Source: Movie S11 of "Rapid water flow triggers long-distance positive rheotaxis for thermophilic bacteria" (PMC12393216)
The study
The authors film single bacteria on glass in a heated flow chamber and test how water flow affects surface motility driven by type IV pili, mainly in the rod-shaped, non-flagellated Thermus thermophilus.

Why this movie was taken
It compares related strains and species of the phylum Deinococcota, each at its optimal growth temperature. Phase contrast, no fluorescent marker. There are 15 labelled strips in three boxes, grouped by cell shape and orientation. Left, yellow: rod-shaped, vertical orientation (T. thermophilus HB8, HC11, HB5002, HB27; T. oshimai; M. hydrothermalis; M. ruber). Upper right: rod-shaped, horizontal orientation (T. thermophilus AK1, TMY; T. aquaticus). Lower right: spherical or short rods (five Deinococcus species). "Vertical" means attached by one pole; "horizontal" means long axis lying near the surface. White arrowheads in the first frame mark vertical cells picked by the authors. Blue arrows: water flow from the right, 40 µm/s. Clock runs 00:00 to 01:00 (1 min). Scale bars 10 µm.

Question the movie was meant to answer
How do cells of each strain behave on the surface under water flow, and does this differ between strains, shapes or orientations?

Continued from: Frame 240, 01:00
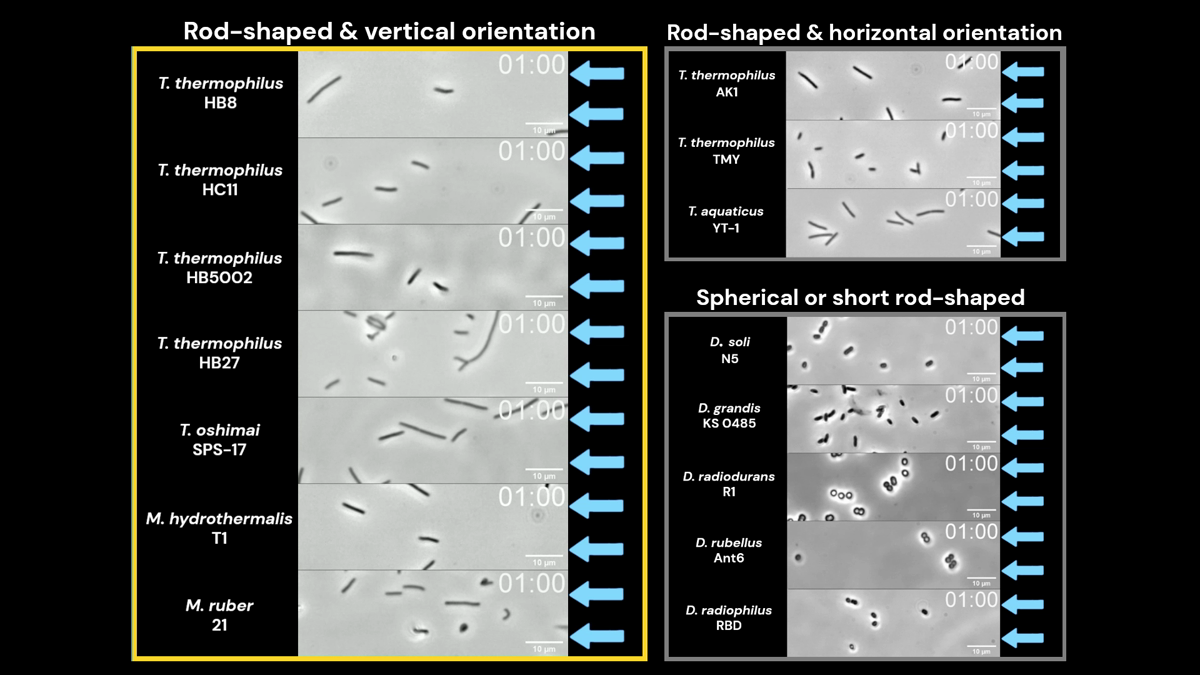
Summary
Rods in the vertical strains behave as tethered levers. One pole holds the glass while drag swings the free body downstream (T. oshimai and HB5002, by 00:04). Alignment is temporary: rods pivot out of line, rear toward end-on and fall back from nearly the same site (T. oshimai, 00:20–00:24). Upstream steps begin by 00:06 and accumulate. The marked HB8 rod gains about 23 µm over the minute (0.4 µm/s), the left T. oshimai rod about 13 µm, two HC11 rods about 10 µm each, and M. ruber cells repeatedly gain 2–3 µm. Drag cannot do this, so type IV pili at the upstream pole are probably retracting and re-anchoring, though no pili are visible. In the authors' HB8 films under the same flow, wild-type cells travel while cells lacking both retraction ATPases, PilT1 and PilT2, stay almost in place. Hold can fail: an HC11 rod drops about 7 µm and catches (00:43–00:45), then about 6 µm (00:55), and M. ruber rods are lost at 00:13, 00:34 and 00:56. Most horizontal rods stay fixed; one AK1 rod slips about 3 µm early on, and another turns slowly, swings into line (00:29) and out again. Most Deinococcus cells hold, while three D. soli cells creep 7–9 µm downstream.

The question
The movie answers partly. Behaviour differs between groups: upstream progress appears mainly in vertical rods, whereas horizontal rods and Deinococcus show none that is clear. Comparing 00:00, 00:26 and 01:00 shows this best for HB8, the left T. oshimai rod and M. ruber. Vertical strains also differ. HC11 combines gains with slips, HB27 gains about 4 µm, HB5002 mostly pivots but creeps about 5 µm, and M. hydrothermalis rears with less than 1 µm of gain. A review by authors of this work likewise reports limited upstream movement in HB27 and none in AK1 or Deinococcus (PMC12024867). The authors' no-flow film of these strains shows rods rearing and swinging in still water, and single D. soli, D. radiodurans and AK1 cells wandering several micrometres. Flow therefore biases movements the cells already make rather than creating them. Vertical attachment seems to favour upstream movement without guaranteeing it. Few cells per strain, one minute and no pilus label leave cause open; orientation, species, temperature and pilus activity vary together.

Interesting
1. Posture, more than length, seems to decide who slips in T. oshimai. Rods lying across the flow slip steadily, one long rod by about 40 µm, far slower than the bulk flow, while a 9 µm marked rod tethered by one pole climbs. A 7 µm rod did both: it slipped broadside at about 0.4 µm/s for 20 s, let go, swung into line at 00:25, and kept its upstream end within about 1 µm until a slipping rod struck it near 00:47. The switch is clear; its cause is uncertain. Test: vary flow and cell length, and compare pilus-less and retraction mutants.

2. M. hydrothermalis rears and falls repeatedly without progress (00:26, 00:46, 00:53). Lifting may need only loss of secondary contacts, while travel needs new upstream pili. I am fairly sure of the uncoupling, but it rests mainly on one cell. Test: label pili and track height with interference microscopy.

3. A dark, compact M. ruber cell ends about 15 µm away across the flow with almost no net movement along it. Pili may pull it in several directions, but whether it stands end-on or is curled is unclear. I am only moderately sure, since some neighbours drift the same way and local flow could contribute. Test: track beads near it and stop the flow.

